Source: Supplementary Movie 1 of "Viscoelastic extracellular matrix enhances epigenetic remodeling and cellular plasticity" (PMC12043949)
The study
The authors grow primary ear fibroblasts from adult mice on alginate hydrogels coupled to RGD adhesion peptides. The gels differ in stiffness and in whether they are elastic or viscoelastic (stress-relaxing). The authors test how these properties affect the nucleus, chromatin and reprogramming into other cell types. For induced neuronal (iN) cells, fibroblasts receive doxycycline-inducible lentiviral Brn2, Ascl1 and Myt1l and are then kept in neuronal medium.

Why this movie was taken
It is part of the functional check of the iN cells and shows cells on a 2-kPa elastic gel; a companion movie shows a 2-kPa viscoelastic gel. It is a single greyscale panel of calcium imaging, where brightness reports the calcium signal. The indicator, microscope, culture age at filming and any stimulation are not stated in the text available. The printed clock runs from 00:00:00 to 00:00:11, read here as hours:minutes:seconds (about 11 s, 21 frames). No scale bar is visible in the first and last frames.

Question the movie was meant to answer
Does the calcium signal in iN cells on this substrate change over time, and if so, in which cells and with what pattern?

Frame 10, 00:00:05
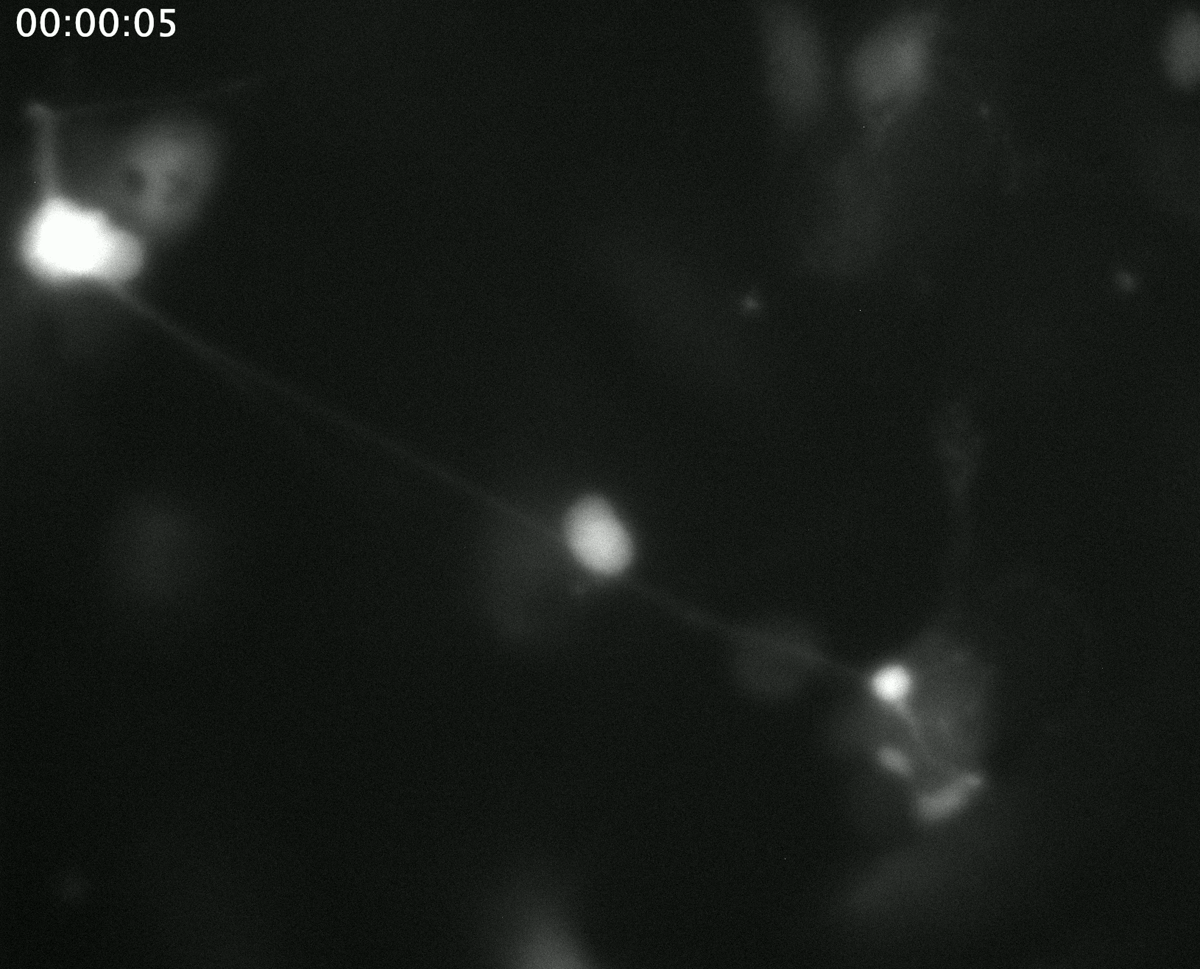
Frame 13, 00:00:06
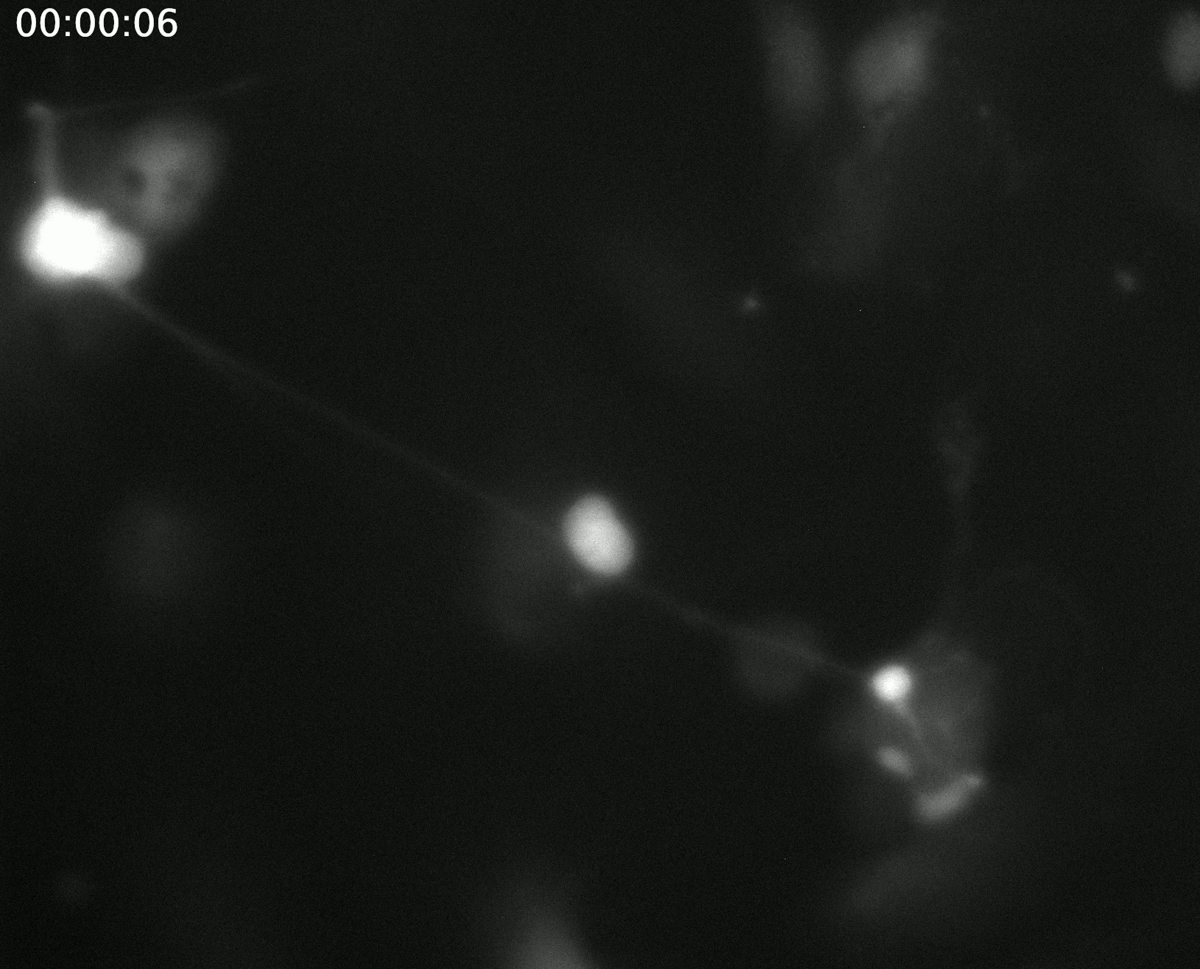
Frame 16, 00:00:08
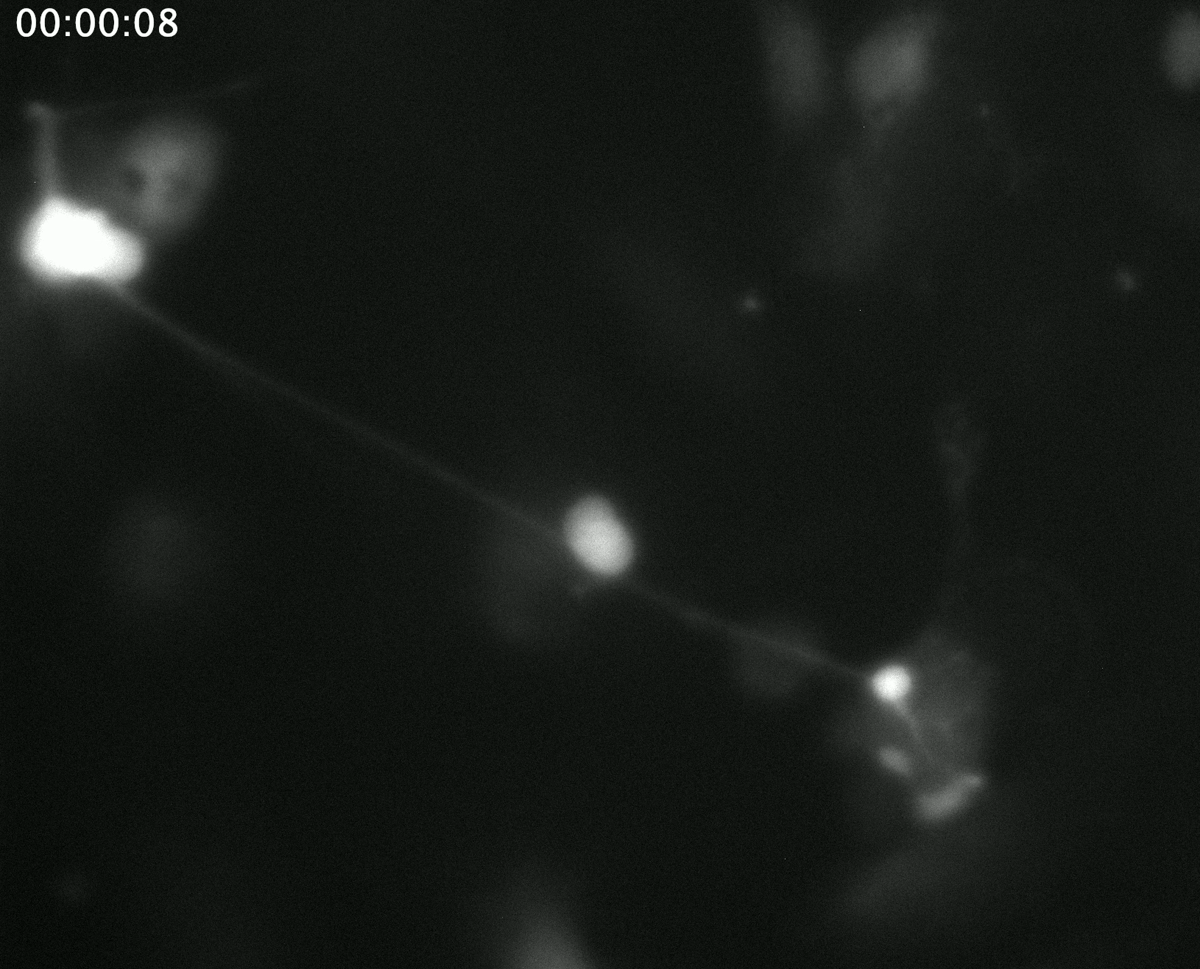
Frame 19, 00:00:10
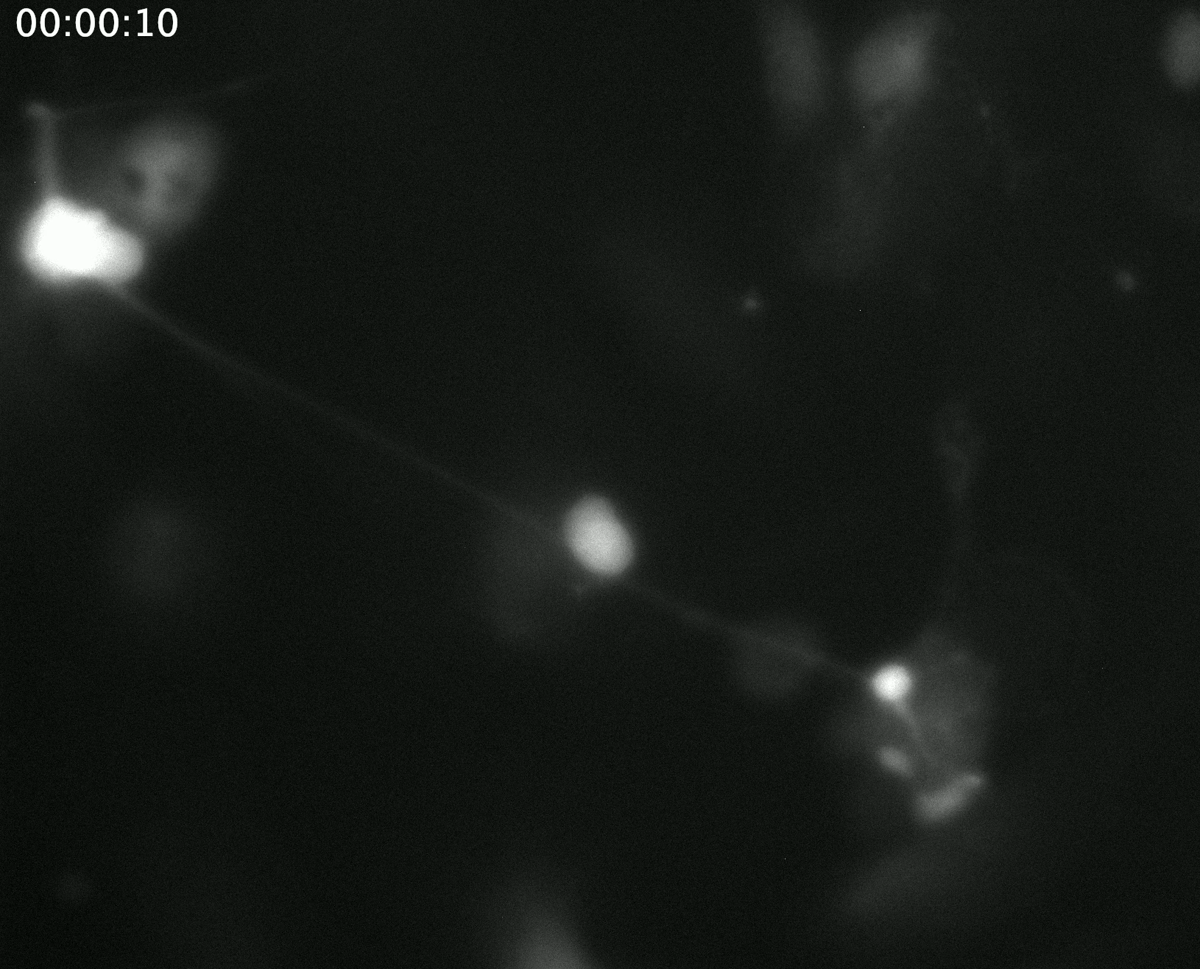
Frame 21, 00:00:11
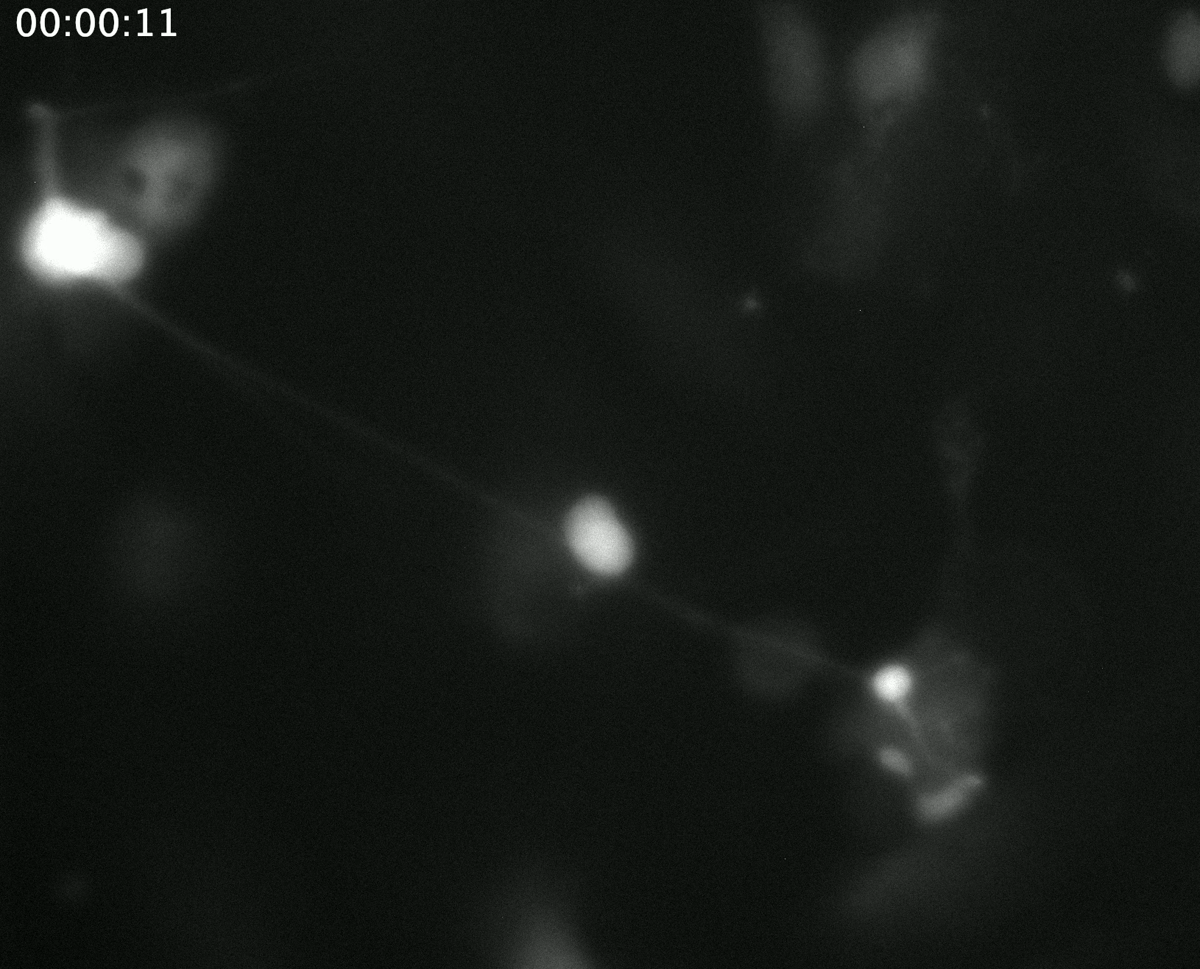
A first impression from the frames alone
One calcium event appears along the whole long neurite within a single frame interval. Seen: between frames 14 and 15 (near 7.8 s) the neurite brightens by roughly 40% over local background. The thread beyond the oval cell rises in the same frame, the more distal strand brightens faintly, and the soma's saturated area spreads. The touching dim cell stays nearly steady. Known: calcium diffusion and most store-release waves are too slow to fill a long process this evenly in about half a second, whereas an action potential opening voltage-gated calcium channels could. Inference: this induced cell probably conducts a regenerative electrical signal along one continuous neurite. Voltage, the indicator and stimulation are unknown, and there is only one event.

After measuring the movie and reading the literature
Calcium flash fills a whole long nerve-like process
In a skin-derived nerve-like cell, calcium rose along the whole visible length of one long process within about half a second, as expected if an electrical signal spread along it, although the film is too slow and lacks the blocker tests needed to prove that.

What the film cannot test comes first: there is no voltage record, channel block, store depletion, cell fill or fast imaging, so the cause of this event is inferred.

What is seen is clear. Between frames 14 and 15 the long process from the bright soma brightens along its whole visible length, in 16 of 16 bins. Contrast over the flanks rises about 41%, 32 standard deviations above earlier frames, and decays with a time constant near 0.85 s. The rise includes the thread beyond the oval cell, the strand past the small round body and the terminal bead. This is one event in one cell.

Artefacts do not explain it. The image moves by at most 0.35 px, no frame repeats, and three of four null lines are flat while the fourth falls slightly. The oval cell flashes three times without clearly lighting the thread, and is fading when the thread flashes. The centre of the touching dim cell is steady, though its upper edge rises by about 2.8 SD. Much of the soma is clipped.

In the companion movie, one event in one cell fills its thread in the same frame, in 5 of 5 bins, by 32%. Against a general rule, the brightest cell there has five somatic events with little in the nearby threads: +1.9% in one (z 3.8, possibly glow), nothing clear in two. Whether those threads belong to it is unknown.

The likeliest cause is depolarisation opening calcium channels throughout the cell (about 80%). Amplitude does not fall with distance and no front is resolved. The unclipped soma lobe peaks a frame later, as when thin processes fill before thick or nuclear regions. At 0.55 s per frame, a propagated spike and passive spread look alike, so 'regenerative' is unproven. The first reader's exclusion of store waves is too firm: a model reaches about 1 um per ms. Joint activation of several cells is not excluded either; another cell in the companion movie rises weakly in the same frame.

The source paper says only that these cells show rhythmic calcium oscillations, citing the movies. Fig. 3, Supplementary Fig. 7 and the Methods I read give no trace, indicator or neurite analysis. The nearest work, conduction-linked calcium along cultured sensory neurites with tetrodotoxin tests, and spike-linked calcium in converted fibroblasts, make this ordinary neuronal biology. What is left is an undescribed instance in one cell on each gel.

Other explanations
1. Passive electrotonic spread from the soma opening calcium channels (about 25%). Lack of decrement over a length this short does not exclude it. Untested.
2. Fast store-release wave (about 8%). Simple diffusion is too slow, but the first reader's general exclusion of store waves is too strong: a model gives stable ryanodine-receptor waves of about 1.06 um/ms (PMC6045568), enough to cross the thread in one frame. Against: it is a simulation, and real waves are generally slower (established knowledge, not tested). Not excluded.
3. Two or more cells depolarised together, their processes meeting near the oval cell (about 10%). For: in Movie 2 a second cell at upper left rises weakly in the same frame as the responding cell (+0.97 against a usual -0.24, SD 0.38, about 3 SD), and here the dim cell's upper edge rises about 2.8 SD. Against: neither passes 4 SD; onset and decay match on both sides of the oval cell.
4. Scattered light, focus or drift (under 2%). Against: narrow line response, flat or falling null lines, shifts at most 0.35 px, no clear thread rise when the oval cell flashes.
5. Lamp or display change (under 1%). Against: background and dim cell centre steady.

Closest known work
Nearest: PMC4583387 (opened), calcium signals conducted along cultured pig sensory neurites after electrical stimulation, Fluo-8, up to 25 Hz, tetrodotoxin tests. Same: neurite calcium as a readout of spike conduction. Differs: native sensory neurons, evoked, pharmacology. Left as new here: only an apparently unstimulated instance (stimulation is not stated) in one fibroblast-derived cell per gel, without mechanism.
PMC4021617 (opened): marmoset fibroblasts converted with ASCL1, BRN2, MYT1L and NEUROD1; field-evoked Fluo-4 rise blocked by tetrodotoxin; action potentials in 17 of 21 cells. Differs: species, evoked, no neurite-spread analysis in the passages read.
PMC9795003 (opened): depolarisation-evoked calcium appears first in dendrites, last in the nucleus. Differs: hippocampal neurons.
PMC6045568 (opened): simulated store waves of about 1 um/ms; bears on rival 2.
PMC1950097 (opened): no measurable nuclear-envelope delay, so the soma lag should not be ascribed to an envelope barrier.
PMC4058809 (opened): mouse fibroblast-derived neurons; my keywords found no passage, so nothing is claimed from it.

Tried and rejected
Onset gradient by frame-15/16 ratio: none. Drift, repeats, bleaching, clipping, null lines: do not explain the event. False thread signals from flashing neighbours: oval cell none clear. For cell A of Movie 2, a first trace and a stacked map showed none, but a better-centred trace found +1.9% in the right thread (z 3.8; 95% upper limit 2.9%), 0.0% on the left and +0.9% (z 0.9) upper right; so 'no measurable rise' was corrected. The same test gave -4.2% (z -3.5) on cell B's thread; that value comes from one event, frame 18, which falls in that thread's own decay. Camera row-readout as the cause of the oval cell's split at frames 13/14 and 20/21 was considered but not tested. Literature searches for neurite-wide calcium events in iN cells gave no direct match.

